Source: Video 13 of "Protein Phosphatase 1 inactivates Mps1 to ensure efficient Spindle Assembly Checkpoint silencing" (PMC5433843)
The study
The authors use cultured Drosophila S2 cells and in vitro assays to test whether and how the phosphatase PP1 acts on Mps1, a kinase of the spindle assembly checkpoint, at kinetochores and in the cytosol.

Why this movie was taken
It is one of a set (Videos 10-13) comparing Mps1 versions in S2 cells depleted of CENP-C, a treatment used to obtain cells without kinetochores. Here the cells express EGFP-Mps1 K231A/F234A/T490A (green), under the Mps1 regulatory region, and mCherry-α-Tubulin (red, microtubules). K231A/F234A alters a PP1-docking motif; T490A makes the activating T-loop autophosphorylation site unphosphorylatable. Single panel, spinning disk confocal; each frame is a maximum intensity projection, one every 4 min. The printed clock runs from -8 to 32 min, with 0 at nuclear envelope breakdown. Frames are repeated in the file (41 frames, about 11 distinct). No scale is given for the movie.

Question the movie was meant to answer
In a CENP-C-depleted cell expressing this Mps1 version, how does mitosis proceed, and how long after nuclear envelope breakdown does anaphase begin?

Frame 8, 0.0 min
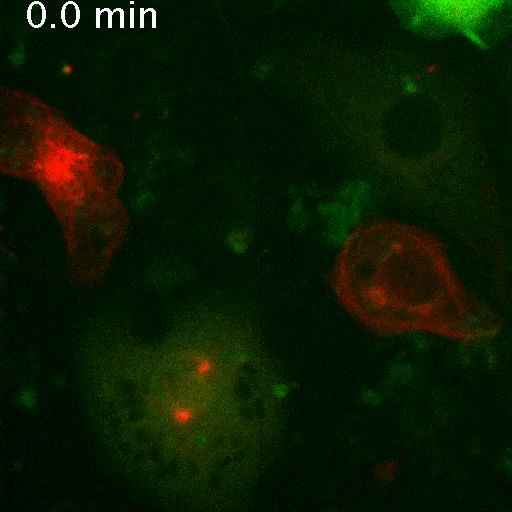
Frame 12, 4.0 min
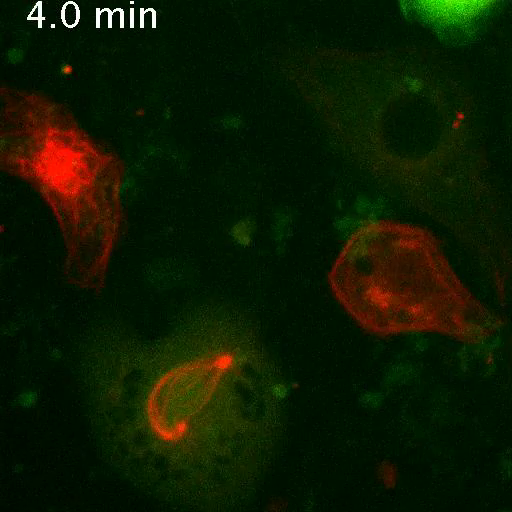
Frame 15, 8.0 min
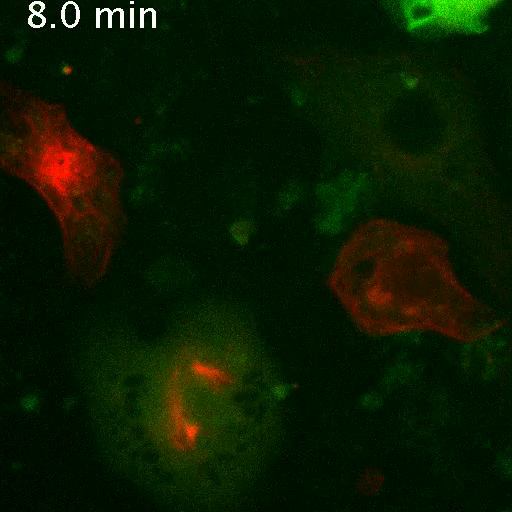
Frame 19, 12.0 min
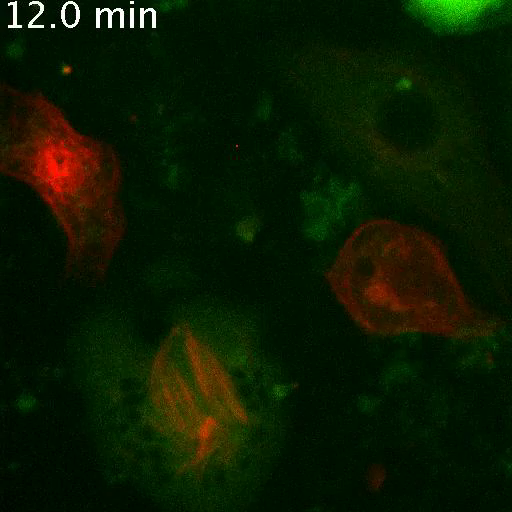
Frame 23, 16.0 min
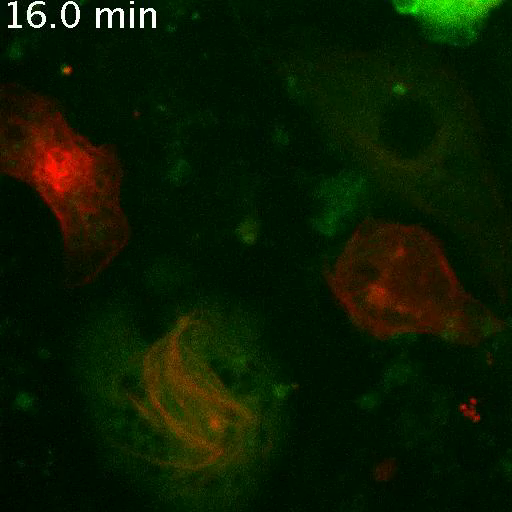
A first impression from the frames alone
Loss of EGFP-Mps1 enrichment coincides with the spindle becoming straight, as if a shared boundary gave way. Frames: EGFP-Mps1 is raised in the former nuclear space while the spindle is bowed (4 min) or C-shaped (8 min). It becomes nearly even with the cytoplasm by 12 min, when long bundles have straightened and spread. By 16 min vacuoles press into the array's concave side. Established knowledge: remnant membranes surround S2 spindles, and some spindle and checkpoint proteins gather there early in mitosis. Inference: one membrane boundary could both retain Mps1 and force the spindle to buckle, so its failure would release both. This would link spindle mechanics to the concentration of a checkpoint kinase that has no kinetochore platform. Falling Cdk1 activity could instead cause both changes.

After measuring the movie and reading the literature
Mps1 haze outlasts the bent spindle's straightening
In this one fly cell the checkpoint enzyme Mps1 is mildly concentrated around the dividing spindle and remains so when the bent spindle straightens, fading later mostly as vacuoles enter the area, so the two changes do not mark one boundary giving way.

The question was whether one boundary around the former nucleus both holds Mps1 in and bends the spindle, so that its failure at about 12 min releases both. The decisive tests, a membrane marker, inert GFP or laser cutting, cannot be run on these movies. What can be tested is timing, and it came out against the idea.

Half of the observation holds. EGFP-Mps1 is excluded from the nucleus, then enriched in the spindle area after breakdown: 1.25 at 0 min, 1.65 at 4 min. The spindle is bowed at 4 min, C-shaped at 8 and nearly straight at 12.

The coincidence fails. At 12 min Mps1 enrichment is 1.47 against 1.28 at 8 min, higher in 17 of 18 analysis settings; the ratio nears one only at 24 min. Bundles also curve again at 16 min. In the only other C-shaped spindle, Video 12, enrichment is 1.19-1.21 while bent and 1.25-1.26 once open. So in 2 of 2 C-shaped cells the signal outlasts the bend. Videos 10 and 11 are enriched without a C shape.

In 4 of 4 cells Mps1 is still enriched (1.20-1.32) at the anaphase frame that Fig 5C marks, and lower four to eight minutes later. That fall is not simply Mps1 dispersing. Vacuoles fill about half or more of the sampled space in this cell at 24-32 min, and with dark objects left out the decline is shallow, from 1.29 at 12 min to 1.09 at 24. Other results also temper my account: 16 and 20 min are below 8 min in most settings, Video 10 shows no enrichment at breakdown (1.00), and cytoplasm near the nucleus is already 1.15-1.21 times brighter than that farther out before breakdown.

I therefore infer, at about 65%, two separate events: mild Mps1 enrichment in an organelle-poor spindle area that lasts until anaphase, and bundle straightening during earlier spindle reshaping. The cause is untested. Simple organelle-free volume plus cell shape, without retention, remains possible. An envelope that bends the early spindle also remains possible.

Early gathering of tubulin, Megator and Mad2 in the S2 nuclear space is already described, with membranes proposed as the cause; embryo work favours a membrane-less matrix. The source paper plots only mitotic timing, and its blot shows CENP-C depleted and endogenous Mps1 faint. What is left as new is small: the same mild enrichment for T490A Mps1 in one CENP-C-depleted cell.

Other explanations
Tests the membrane claim needs (ER/lamin marker, inert GFP, laser cut, faster single planes) cannot be run here.
1. One boundary retains Mps1 and buckles the spindle, and releases both (about 5%). For: membranes encase early S2 prometaphase nuclei. Against: Mps1 outlasts the bend in 2 of 2 C-shaped cells; Videos 10 and 11 are enriched without a C shape; bundles re-curve.
2. Remnant envelope bends the early spindle, Mps1 retention separate (about 15%; overlaps with best). For: bent at 4-8 min in a nucleus-sized area. Against: untested; lack of kinetochores and poor pole organisation can bend spindles too. Only 2 of 4 cells are C-shaped.
3. Organelle-free volume plus cell thickness explain the whole profile, with no Mps1 retention (about 15%). For: cytoplasm near the nucleus is already 1.15-1.21 of farther cytoplasm before NEB; vacuole exclusion cuts 12 min from 1.47 to 1.29. Against: 1.29 remains, and Video 12, with almost no dark fraction, shows 1.19-1.26. Not excluded without inert GFP.
4. Red bleed or Mps1 on microtubules. For: green/red slope 0.10-0.13 late. Against as sole cause: microtubules masked, and the 0.12 subtraction keeps 12 min at 1.17 or more.
5. Bleaching or display scaling: cell mean green 25.1-26.9; rejected.

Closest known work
Nearest opened: PMC6003134, EM of S2 mitosis. It relays that tubulin, Megator and Mad2 gather in the nucleoplasm early in prometaphase for about 10 min before spreading (from Schweizer et al. 2015), with spindle-envelope confinement suggested; its EM finds membranes discontinuous after PM3 yet mitochondria mostly excluded. Same: cell type, space, organelle exclusion. Differs: not Mps1, no bend, kinetochores present. Left as new: only that a T490A Mps1 does likewise in one CENP-C-depleted cell.
PMC6261614 (opened): fly embryo; Cyclin B, Polo, Ran co-localise with a membrane-less spindle matrix; says Megator/Tpr spatially regulates Mad2 and Mps1. Differs: embryo, no bend.
PMC4114980 (opened): Chromator binds free tubulin; argues envelope remnants are no barrier to most proteins.
Not read: Schweizer 2015 (a guessed id failed) and Lince-Faria 2009 (PMC2686406 closed). PMC12871194 (seen in search only): envelope force reshapes fission yeast spindles.

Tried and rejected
- Fixed nuclear outline: spindle moves off it; cross-check only.
- Brightest-patch and area measures: dominated by debris.
- Soluble tubulin as inert control: out-of-focus microtubules contaminate it.
- Cyclin B, Video 14: 1.55-2.17 over nearby cytoplasm to frame 308, but includes microtubules and uses an inverted panel; no test of coupling.
- My earlier wording that Mps1 is lost around anaphase: narrowed, since dark organelles and nuclei account for much of the fall.
- Path tracing used hand-picked ends and no error bars.

